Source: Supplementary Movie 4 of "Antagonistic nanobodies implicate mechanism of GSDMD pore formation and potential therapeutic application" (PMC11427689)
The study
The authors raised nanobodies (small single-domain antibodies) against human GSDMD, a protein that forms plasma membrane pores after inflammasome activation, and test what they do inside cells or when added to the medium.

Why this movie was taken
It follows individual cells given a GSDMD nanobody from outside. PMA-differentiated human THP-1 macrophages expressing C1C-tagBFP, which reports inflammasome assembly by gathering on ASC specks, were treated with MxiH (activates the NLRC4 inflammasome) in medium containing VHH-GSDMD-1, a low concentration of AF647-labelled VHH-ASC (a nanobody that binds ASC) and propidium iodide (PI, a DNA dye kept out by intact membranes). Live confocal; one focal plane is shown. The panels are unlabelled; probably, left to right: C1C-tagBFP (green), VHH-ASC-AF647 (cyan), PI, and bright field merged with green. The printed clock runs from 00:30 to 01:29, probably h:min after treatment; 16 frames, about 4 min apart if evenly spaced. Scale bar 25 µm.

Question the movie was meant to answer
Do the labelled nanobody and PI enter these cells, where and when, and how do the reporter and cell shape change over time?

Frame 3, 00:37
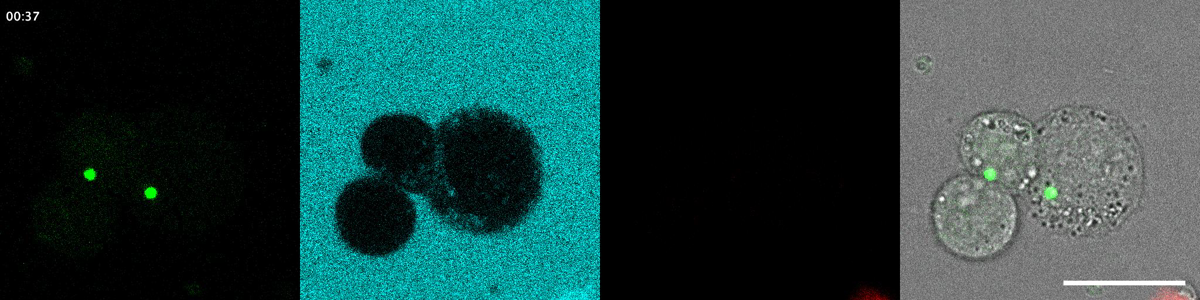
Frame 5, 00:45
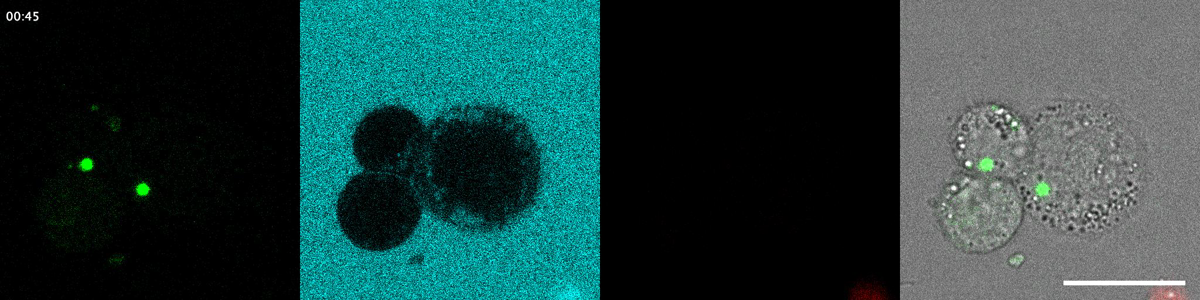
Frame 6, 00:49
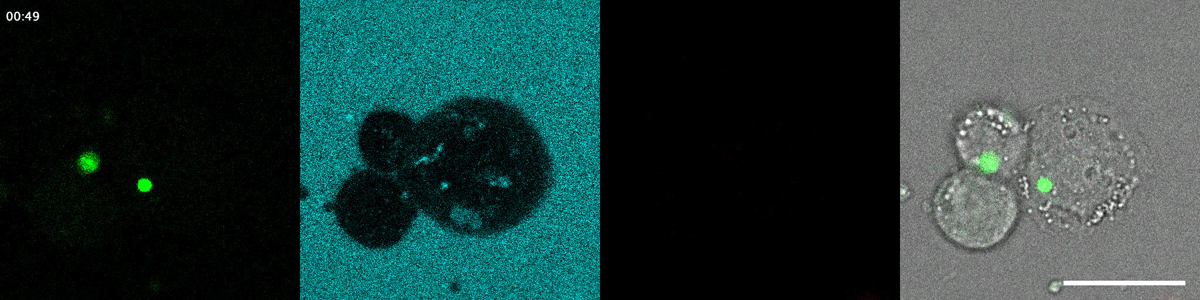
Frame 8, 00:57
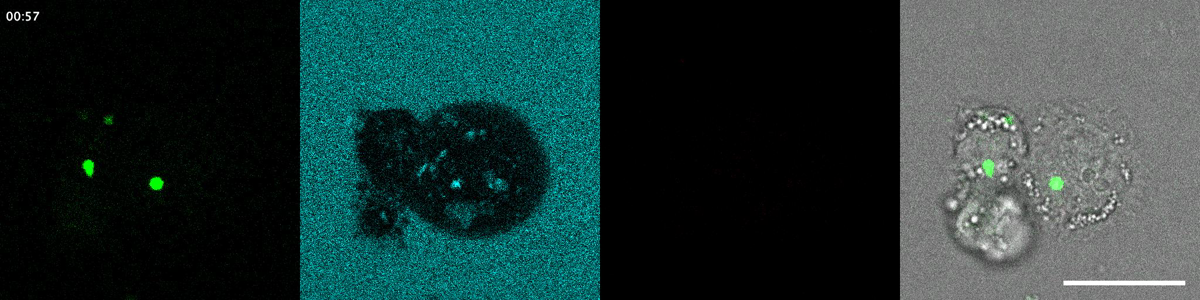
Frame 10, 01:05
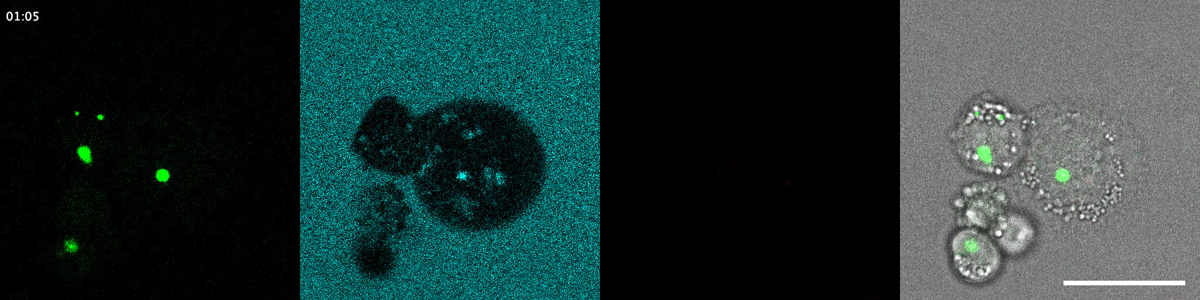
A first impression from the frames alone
The cell with the fullest reporter recruitment is the one whose speck never clearly gains nanobody: possible competition for ASC. Seen: the second cell's cytosolic C1C-tagBFP falls nearly to background by about 00:45 and its large speck stays without clear VHH-ASC to 01:29. The third cell's speck is smaller and marked by VHH-ASC, and its lobe keeps diffuse reporter to the end. Known: published VHH-ASC binds the ASC CARD, and C1C is presumably the caspase-1 CARD, so both may need the same ASC surface. Inference: dense early C1C could hide the epitope in the second cell, making a leaky cell look unmarked. In the third cell, nanobody arriving early could slow C1C recruitment. The marker would then under-report entry, and differing pore number need not explain the difference. The largest cell, bright in both, argues against simple exclusion unless its C1C covers ASC less fully.

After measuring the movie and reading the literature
Faint nanobody mark is probably not competition
In three neighbouring macrophages, one cell's inflammasome speck is only very faintly marked by a nanobody added outside, but the three comparable reporter-rich specks tracked in full in other recordings all bind it strongly, so low uptake is a simpler, though untested, explanation than blocking by the reporter.

The tests that would decide the cause (permeabilising the cell, an ASC-independent entry measure, whole z-stacks, a cell without C1C) cannot be run on these files. What follows rests on one weakly marked cell of three.

Three touching macrophages each form an inflammasome speck with a nanobody against ASC outside. The first reader noticed that the cell most visibly emptied of diffuse C1C has a speck hardly marked by nanobody, and proposed that C1C hides the binding site.

The contrast is seen but overstated. Diffuse C1C in the second cell falls from about 27 to 5 grey levels by 00:45. Its nanobody contrast is then +4 to +22, against +111 to +173 in the largest cell after 00:49. Yet it is not blank: a small spot sits on its speck at 00:49-01:05 (33.5 against 18.4, SD 3.9), unmatched at 460 overlapping control positions. It is unresolved before, and not detected in most later frames, where focus or bright medium interferes.

Movie 5, another plane of the same cells, shows why absence is hard to prove. At 01:05 the largest cell's speck still shows bright C1C there but nanobody contrast +6; Movie 4 gives +173. At 01:21-01:29 the third cell is unmarked in Movie 4 and marked in Movie 5. Even so, cell 2 in its better-focused frames remains far dimmer than cell 1, so a true difference is likely.

Competition fits poorly. Four of five fully visible large C1C specks are strongly marked: the largest cell here, one in Movie 3 and two in Movie 6. The largest cell's speck was rich in C1C before most nanobody arrived. Against my reading, two specks cut by Movie 3's edge lack nanobody at their centre, with entry and focus unknown. The reverse idea, early nanobody slowing C1C, has some support: the third cell's speck stayed small once nanobody appeared. But the largest cell was marked as early and still emptied its cytosol, and a Movie 6 speck gained C1C while nanobody rose.

The best account, inferred, is lower uptake through short-lived pores. The paper describes likely transient pores and reduced influx with this inhibitor and uses VHH-ASC as a sensitive marker. The nearest earlier work shows the same probe entering through GSDMD and marking specks. Neither tests competition in the passages read; Figs 5 and 7 do not show these cells, and Figs S8-S12 were unavailable. What is left as new is a single faintly marked cell. Partial competition is not excluded, but nothing here requires it.

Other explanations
1. C1C blocks the nanobody epitope (the finding's claim), ~8% as main cause. FOR: VHH-ASC binds ASC CARD, a plausible shared surface; cell 2 fits; two edge-cut Movie 3 specks lack VHH at their centre. AGAINST: 4 of 5 fully visible large C1C specks are strongly marked: the largest cell here, one in Movie 3 (17-35k, VHH 133-245) and two in Movie 6 (18-57k after marking, mostly VHH 195-254). The largest cell already had 27-36k C1C at 00:30-00:45 with VHH +22 to +66, then rose to +173 with C1C nearly flat. The leaky Movie 6 cells approximate the finding's permeabilisation test, in other cells, without C1C clearly complete first.
2. Early nanobody slows C1C recruitment in cell 3, ~10%. FOR: its speck has ~9k C1C and no VHH at 00:33, is marked at 00:37, then stays 10-17k with cytosol undrained. AGAINST: the largest cell is marked from 00:30 yet depletes its cytosol; a Movie 6 speck gains C1C (24.9 to 33.5k) as VHH rises 164 to 221, though lysis may also lower cytosolic C1C. A smaller speck from the start predicts the same.
3. Cell 2's speck is ASC-poor, with NLRC4 recruiting C1C directly, ~7%. FOR: such recruitment is reported. AGAINST: no LDH release from ASC-deficient THP-1 given MxiH, plus the weak VHH spot; ASC was not imaged independently.
4. Bleed-through makes the weak spot: unlikely, since a 32.7k green speck gives VHH +6 in Movie 5 frame 10.

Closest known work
Nearest: PMC9174887 (Bertheloot 2022, passages read). Same: low-dose VHH-ASC-AF647 from the medium enters inflammasome-activated THP-1 cells and marks ASC-GFP specks, blocked by VX-765 and needing GSDMD; VHH-ASC binds ASC CARD and can disassemble specks. Differs: ASC-GFP not C1C, no inhibitory GSDMD nanobody. Left as new: only one C1C-rich, weakly marked cell.
PMC11427689 (source, passages read): same cells and probe; competition not discussed there.
PMC10690566 (passages read): an ASC-CARD nanobody labels the dense centre of endogenous specks where antibody is mainly peripheral; a probe-access effect in fixed cells, not competition with C1C.
PMC9623368 (passages read): C1C-EGFP as speck reporter; no competition test seen.
PMC10318405 and PMC10692205: abstract openings only; caspase-1 CARD recruitment by ASC, and other GSDMD nanobodies.
Schmidt 2016, origin of VHH-ASC: the id tried was not in the open collection; known only through PMC9174887.

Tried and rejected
Per-frame random-position null and same-offset null: weak excess in cell 2, not none. Bleed-through as its source: rejected. Frames 11-13 as proof of absence: rejected as probably off-focus. Movie 5 as an independent repeat: rejected, same cells and three shared images. An inverse C1C/VHH relation: not seen among fully visible specks, since the smallest (cell 3) and four of five large ones are all strongly marked; no correlation coefficient was calculated because green is clipped and specks are few. Two edge-cut Movie 3 specks do not fit strong marking and are kept as evidence against my reading. Six searches found no report of C1C/VHH-ASC competition; openly licensed papers only.

